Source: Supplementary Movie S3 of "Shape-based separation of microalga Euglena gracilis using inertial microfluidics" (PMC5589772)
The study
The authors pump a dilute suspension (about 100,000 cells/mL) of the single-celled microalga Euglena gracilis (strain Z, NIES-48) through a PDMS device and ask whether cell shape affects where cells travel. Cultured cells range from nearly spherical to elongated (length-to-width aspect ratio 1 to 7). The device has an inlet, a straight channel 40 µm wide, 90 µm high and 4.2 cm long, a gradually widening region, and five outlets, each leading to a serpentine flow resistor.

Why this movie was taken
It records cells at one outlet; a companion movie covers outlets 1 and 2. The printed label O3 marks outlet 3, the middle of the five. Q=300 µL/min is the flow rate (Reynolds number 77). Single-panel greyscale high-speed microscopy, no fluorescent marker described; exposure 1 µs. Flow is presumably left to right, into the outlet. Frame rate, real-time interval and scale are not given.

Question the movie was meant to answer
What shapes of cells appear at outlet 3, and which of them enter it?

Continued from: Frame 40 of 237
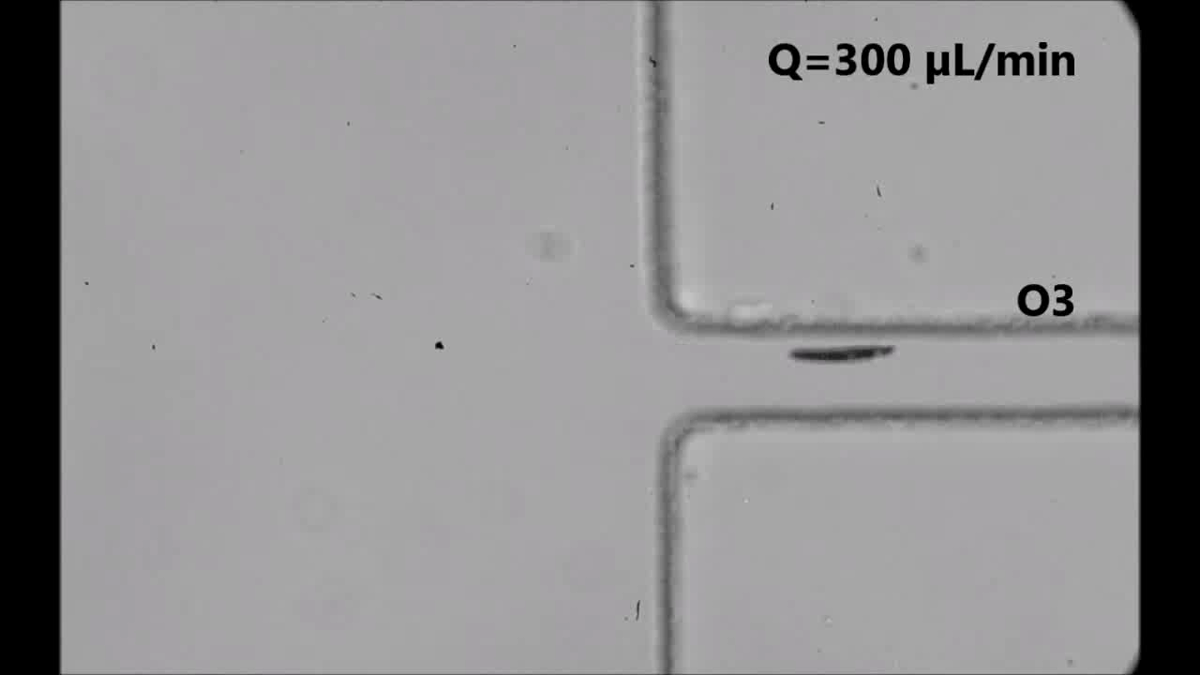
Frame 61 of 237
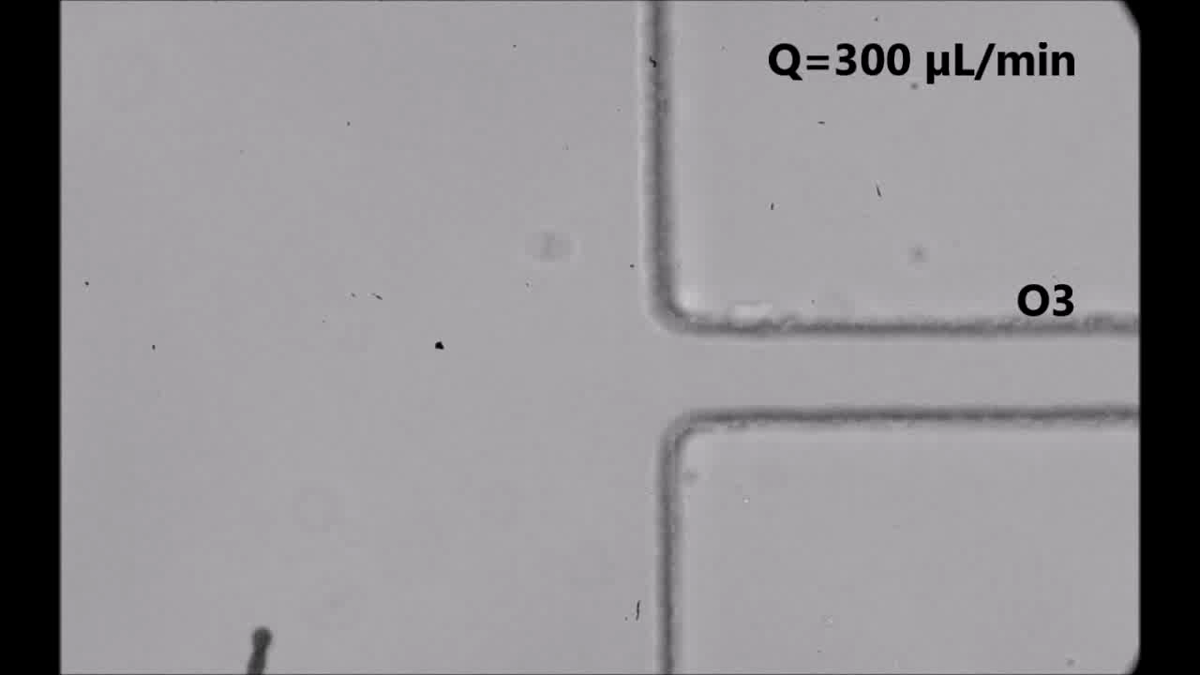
The first *Euglena* leaves through outlet 3 without lodging, clearing the view within three frames as expected at its last speed. The flow then delivers what is probably a second elongated *Euglena*, on the opposite side of outlet 3's axis. It is also carried nearly broadside, at a steady pace close to the first cell's on arrival, which suggests the widened flow commonly sets this crosswise orientation.

The visible part is a narrow body ending in a rounded knob. The rest lies outside the view, so its aspect ratio cannot be measured. The knob could be a bulge formed by sliding pellicle strips (metaboly) or an unevenly wide cell end. It keeps its shape here, but metaboly usually takes seconds, so a transit this brief would probably show it frozen.

The knob first slips slightly away from outlet 3's axis, about one part in thirteen, and then holds its distance, as if the fluid here is still spreading before the outlet's pull takes over. Meanwhile the visible body turns slowly, from about 3 to 5° from crosswise to about 11 or 12°, with the knobbed end leading as the first cell's inner end did. The cell is not visibly being captured by outlet 3. A neighbouring outlet looks more likely, but its route is undecided.

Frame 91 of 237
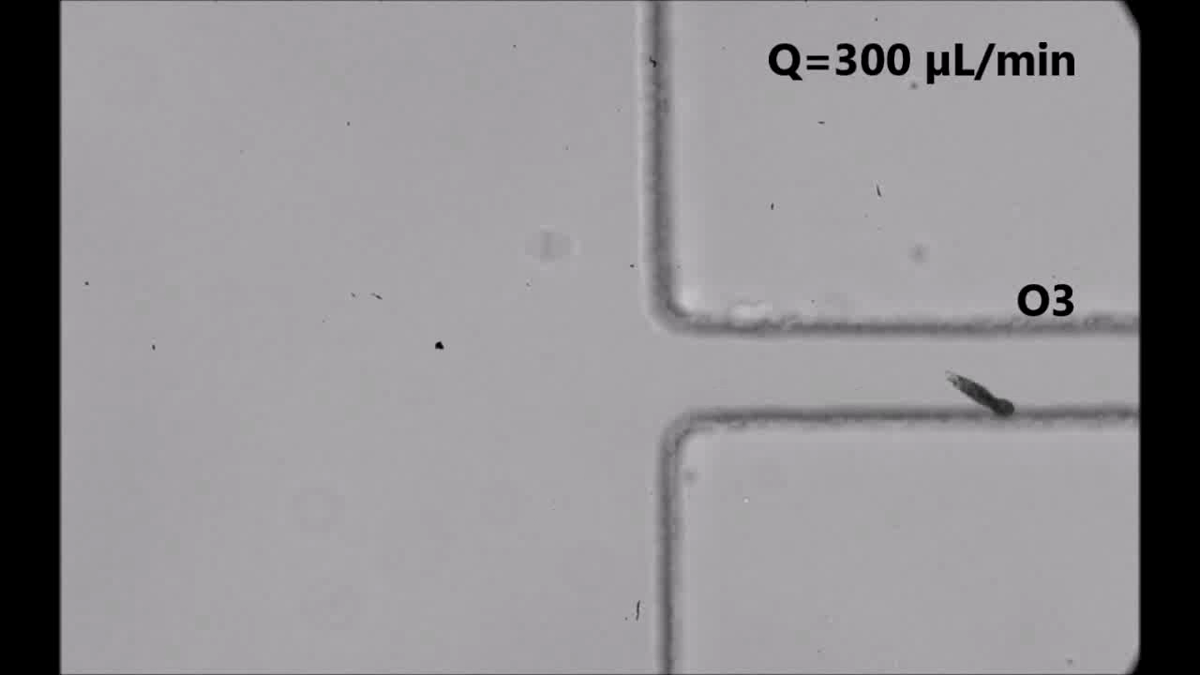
The converging flow captures the second *Euglena* too, so my guess that it would leave by a neighbouring outlet was wrong. Now seen whole, the cell is about four times longer than wide, moderately elongated. It drifts inward ever more steeply, from about one part in five to nearly one in one, while its forward pace barely changes until it nears the mouth. It then shoots into outlet 3, covering more than five body lengths in five frames, versus about one earlier.

The knobbed end leads throughout as stretching flow probably turns the body toward its path. Inside, the body has swung past alignment and the knob now appears to touch, or nearly touch, the nearer wall. This mirrors the first cell, supporting rotation by wall shear; contact could add to it.

The knob survives this acceleration, so the pellicle holds its shape on this timescale, though that cannot distinguish a metaboly bulge from a fixed end. Outlet 3 evidently draws elongated cells from both sides.

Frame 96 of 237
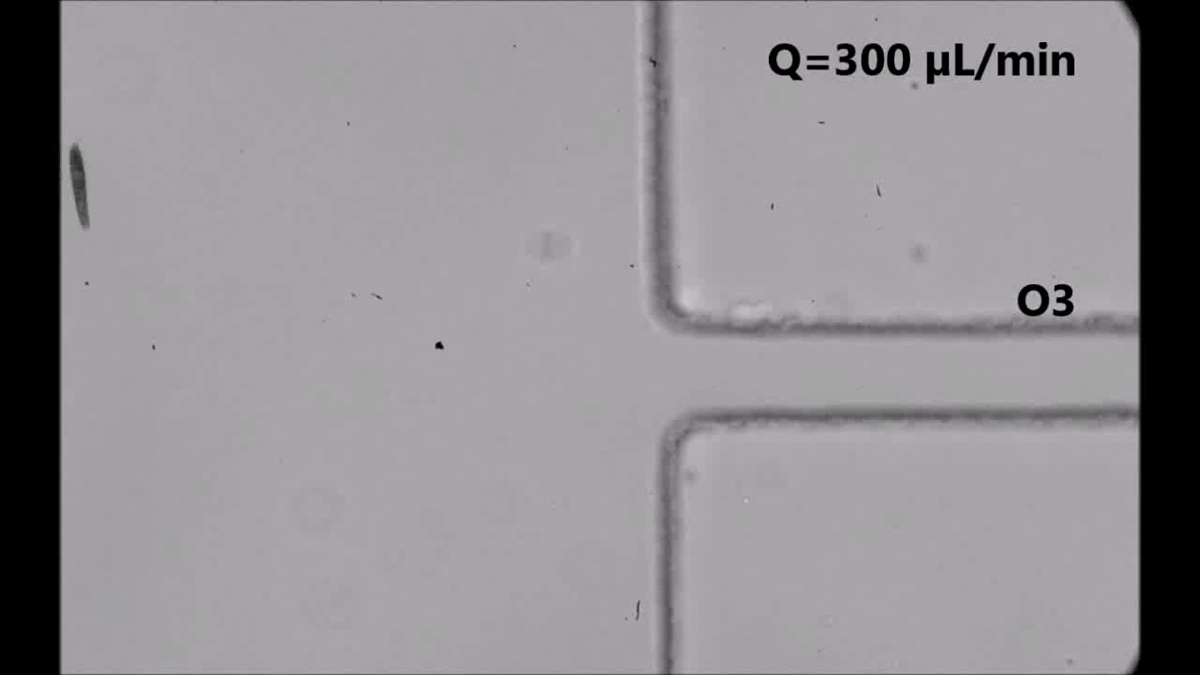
Shear near the wall flips the second *Euglena* end over end and sweeps it out through outlet 3. In one frame the knobbed end, still at or nearly at the wall, advances about 0.9 body length while the free end swings over it and moves more than two. The axis turns by roughly 100°, so the knob now trails. Slow fluid at the wall and faster fluid toward mid-channel would turn a rod this way, strengthening the shear explanation; the wall probably also acts as a pivot. The knob keeps moving, so the cell has not stuck. Its body shows no obvious bend or rounding, suggesting the pellicle withstands the tumble, and it has left by the next frame.

A third elongated *Euglena*, about five to six times longer than wide, then arrives on the first cell's side, about two body lengths off outlet 3's axis. It too lies nearly broadside, supporting a flow-imposed orientation. Its route is undecided.

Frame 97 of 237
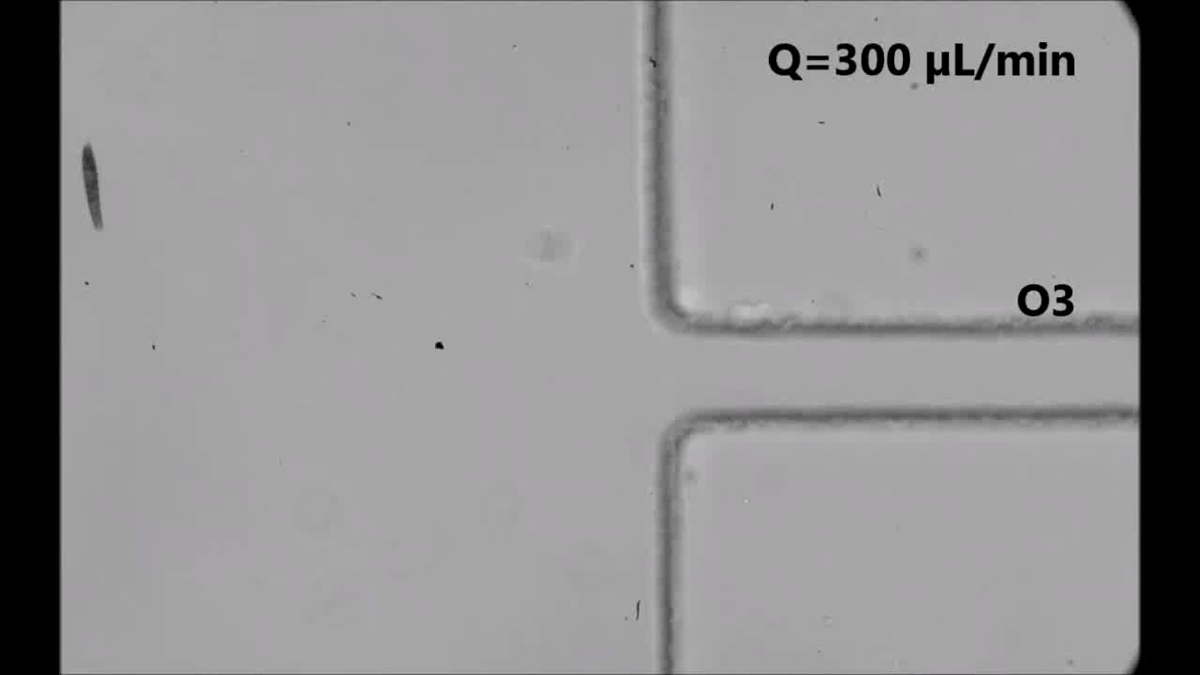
The flow carries the third elongated *Euglena* forward without visibly turning or reshaping it. The cell advances about one-seventh of its body length in this single frame, close to the first cell's pace on arrival, so fluid speed in this part of the widened region appears steady from one cell to the next. That repeatability fits passive transport.

Its long axis stays about 7 to 8° from fully crosswise, with the narrower end nearer outlet 3's axis slightly ahead. Any rotation or inward drift is below what one frame can resolve, suggesting that the stretching and shear near the mouth are still weak here. The pellicle keeps the slender spindle straight, as expected over so short a step.

The first cell also showed little inward slip at this stage yet was captured later, so the absence of drift does not argue against entry, and this cell's route stays undecided.

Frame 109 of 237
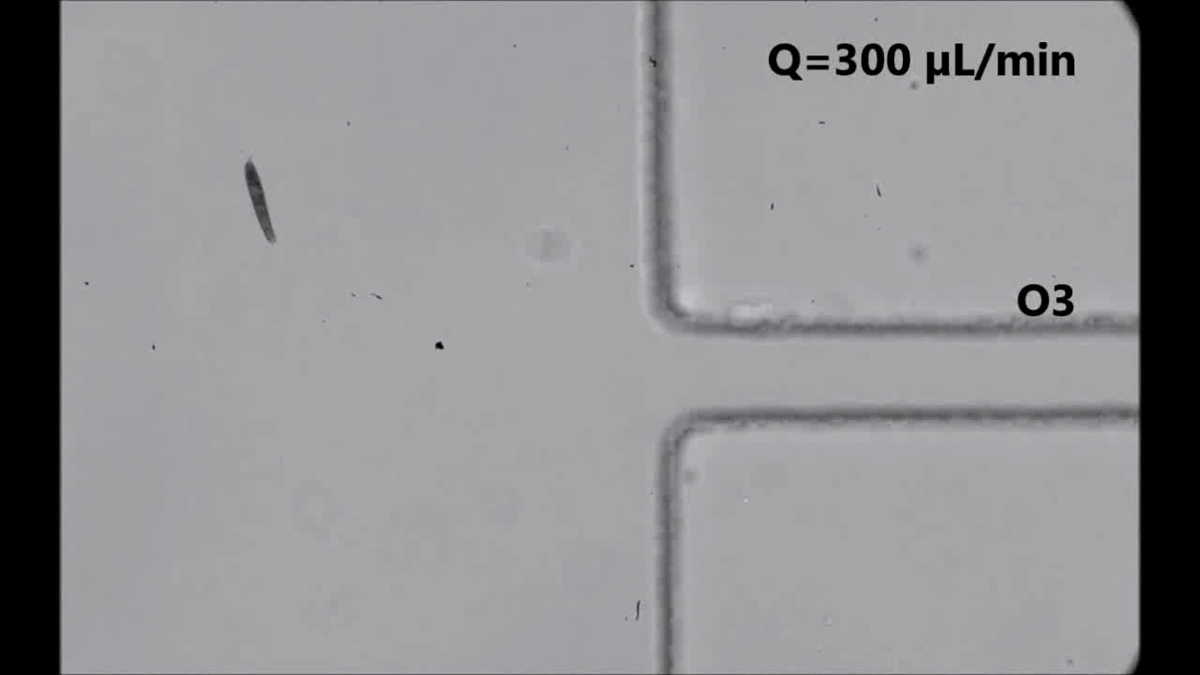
The converging flow has begun to draw the third *Euglena* toward outlet 3 and turn it, without yet speeding it up. It covers nearly two body lengths at a steady pace of about 0.16 body length per frame. Meanwhile its inward drift steepens from roughly one part in fifteen to one in eight. A straight course to the mouth would need to be nearly three times steeper, so its route is still open, but this closely repeats the first cell's early path to capture.

Its tilt roughly doubles to about 16°, led by the narrower end nearer the outlet axis. The repeated turn in a second cell on this side supports a property of the flow, shear or stretching, over individual steering.

The pellicle keeps the spindle straight and its length within a few percent. A faint pale point at the wider end could be a colourless tail tip or a flagellum base, so polarity remains unresolved.

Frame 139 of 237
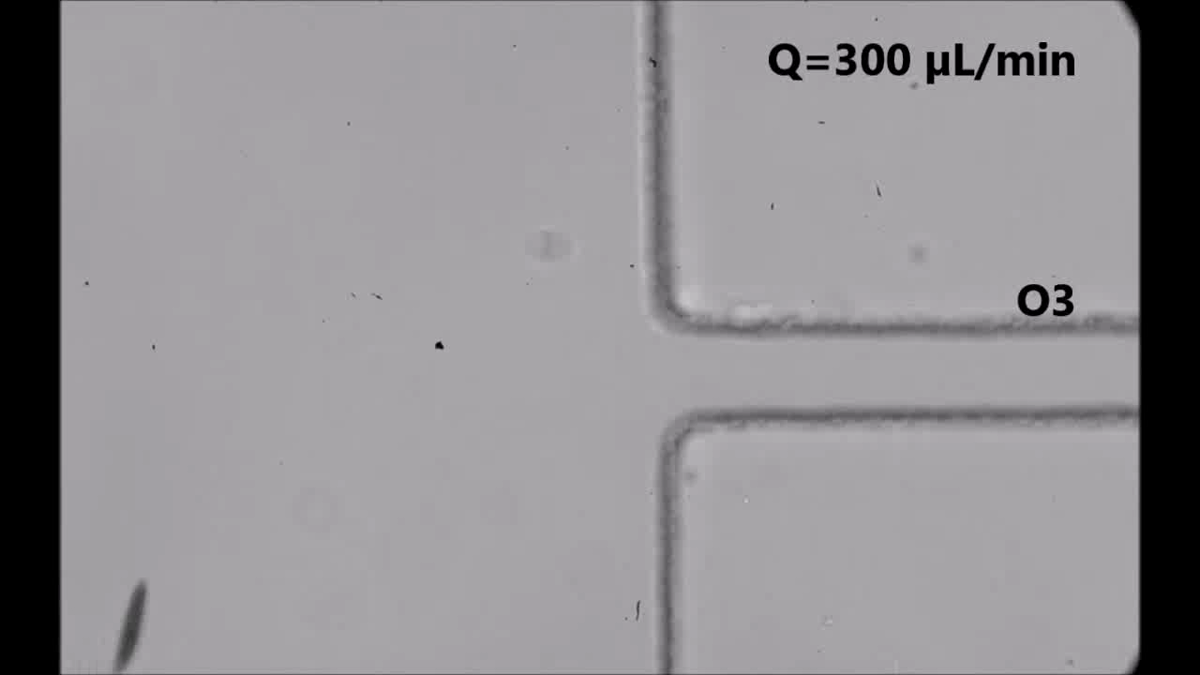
The converging flow captures the third *Euglena*, almost repeating the first cell's route. Its inward drift steepens from about one part in five to nearly one in two, while its axis tilts from about 16° to nearly 50° from crosswise. Its pace rises only late, from about 0.17 to 0.26 body length per frame, before it shoots into outlet 3, covering nearly seven lengths in five frames. Inside, the cell lies about a third of the channel width from the nearer wall, its leading end tipped slightly toward it. That repeat of past-aligned rotation strengthens the case for stretching near the mouth followed by wall shear. The pellicle shows no obvious reshaping, and the cell then clears the view.

A fourth elongated *Euglena* arrives on the second cell's side, a little over two and a half body lengths off-axis, tilted roughly 15° from crosswise. It advances at the usual pace without clear inward drift, so its route is undecided. The three captured cells are all elongated, but without rounder cells for comparison this does not establish selection by shape.

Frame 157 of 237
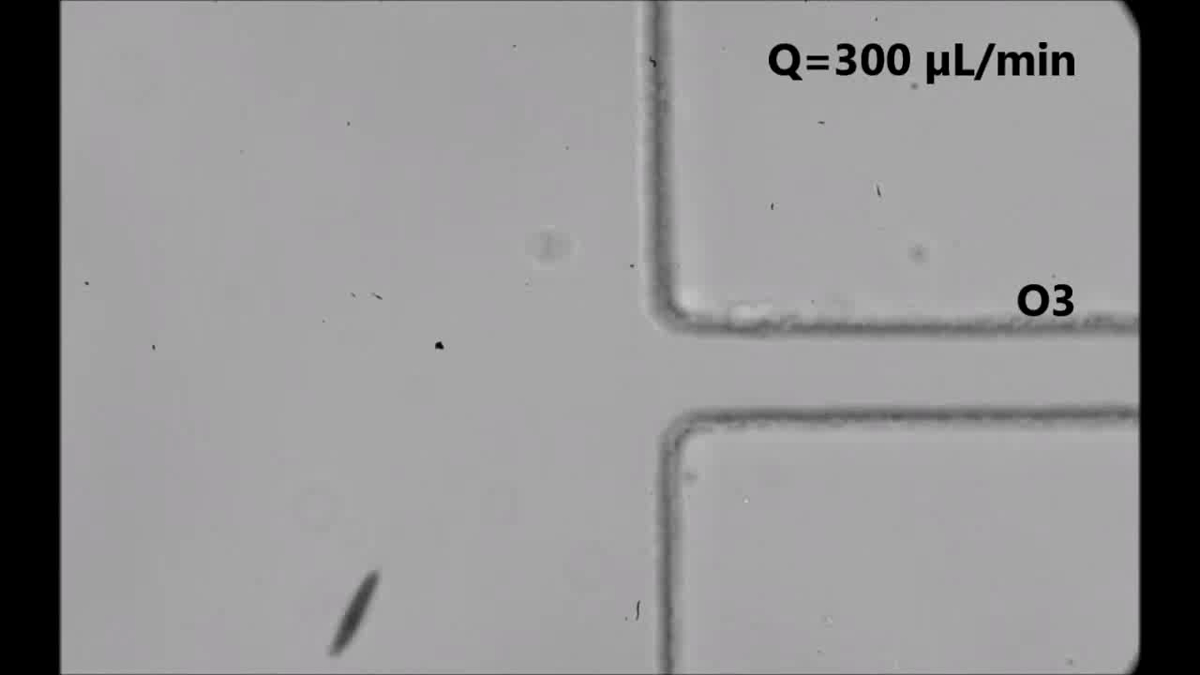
The flow is turning the fourth *Euglena* before it visibly draws the cell toward outlet 3. The body, about five times longer than wide, tilts from about 15° to 27° from crosswise, turning faster late on, with the end nearer the outlet axis leading. Yet the cell advances steadily, about 0.13 body length per frame. It first slips very slightly outward, as the second cell did, and clear inward drift begins only in the last third, reaching roughly one part in six.

A likely cause is that fluid facing the dividing wall must slow and part, while fluid nearer outlet 3 keeps moving, so the long body spans a speed difference and rotates. Growing tilt would also let stretching turn it faster. The pellicle keeps its straight shape and length, so active steering or reshaping is not evident.

This cell lies about two and a half body lengths off-axis, and entry needs a path three to four times steeper. Its route is undecided and will test how wide a strip outlet 3 drains.

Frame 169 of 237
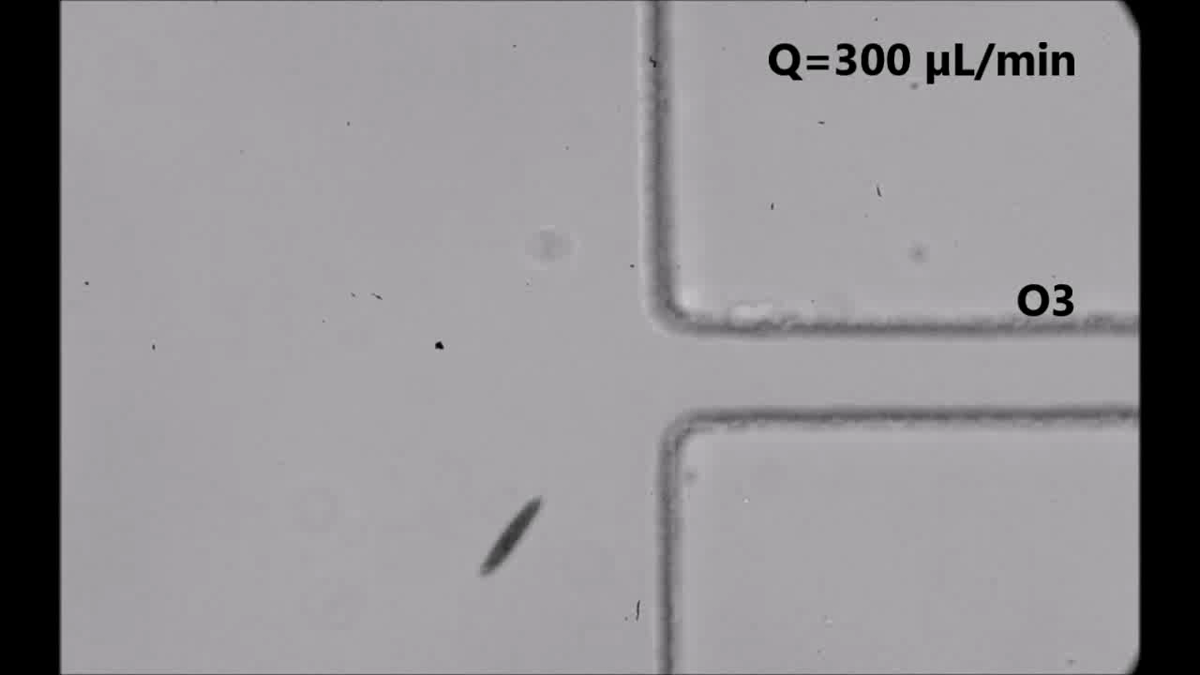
The converging flow has now clearly begun drawing the fourth *Euglena* toward outlet 3, making entry likely, though it has not happened. The cell's inward drift steepens continuously from about one part in five to three in four, close to the slope needed to clear the dividing wall's corner. Its forward pace stays near 0.13 to 0.14 body length per frame, so nearly all its gain in speed is sideways. The wall ahead probably blocks the fluid's forward path and diverts it toward the mouth, taking the cell along.

The body turns another 9° or so, to nearly 40° from crosswise, while its path turns about three times as much toward the outlet. The axis therefore comes within about 15° of its travel direction, mainly because the path bends toward the body's tilt. Stretching and shear could both drive the body's smaller turn. Its straight shape and constant length suggest a pellicle stiff on this timescale, with no sign of active reshaping.

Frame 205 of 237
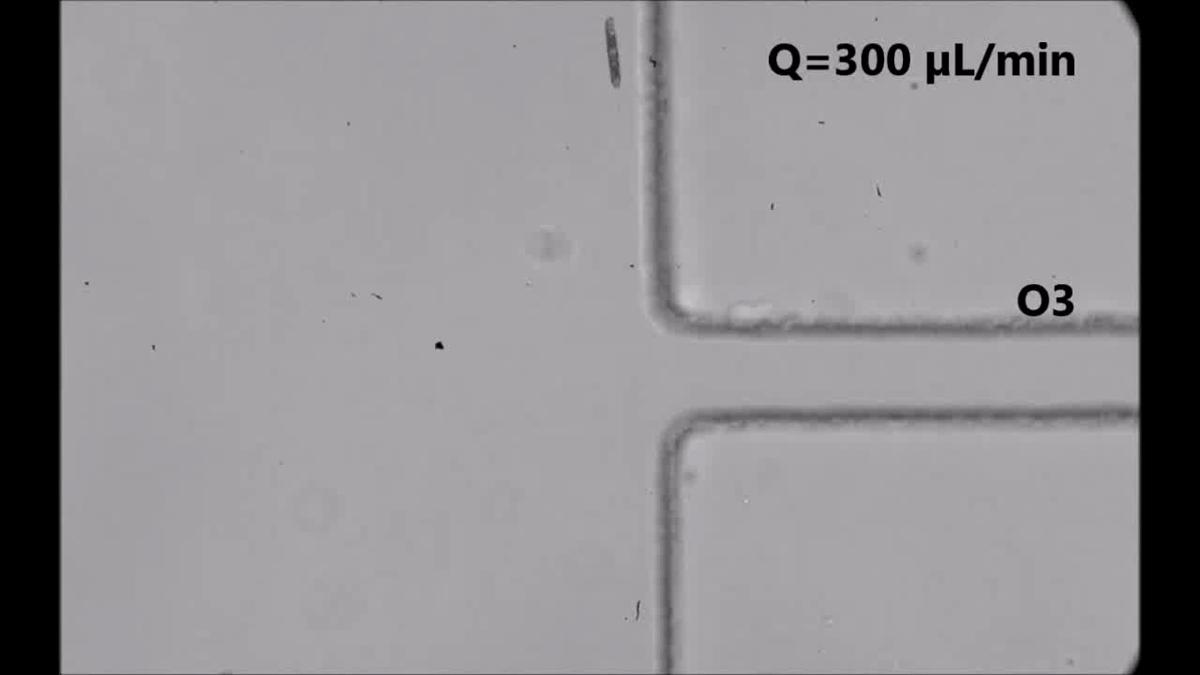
The converging flow takes the fourth *Euglena* into outlet 3, confirming the expected entry. The cell shaves past the dividing wall's corner, probably close enough to touch it, with its axis about 20° from the channel's. Inside, close to that wall, it swings about 7° past alignment with its leading end toward the wall, as the earlier cells did, which again suits wall shear. It soon clears the view without lodging, its spindle unbent.

A fifth elongated *Euglena*, about six times longer than wide, then comes along the face of the opposite dividing wall, about half a body length from it. It moves nearly end-on toward outlet 3, four or five parts sideways for each part forward. Its pace of about 0.06 to 0.08 body length per frame is roughly half that of arriving cells, though increasing. Fluid facing the wall must nearly stop before turning aside, which would explain the slowness; stretching along the wall probably keeps the body aligned. End-on travel resembles swimming, but the speed still looks flow-driven. At over four lengths off-axis, this cell suggests that outlet 3's catchment reaches farther than the earlier captures showed. Its entry remains unseen.

Meanwhile the tip of another cell skims the edge of the view on the fourth cell's side, advancing at the usual arrival pace while slipping slightly outward. Too little of it shows to judge its shape or route.

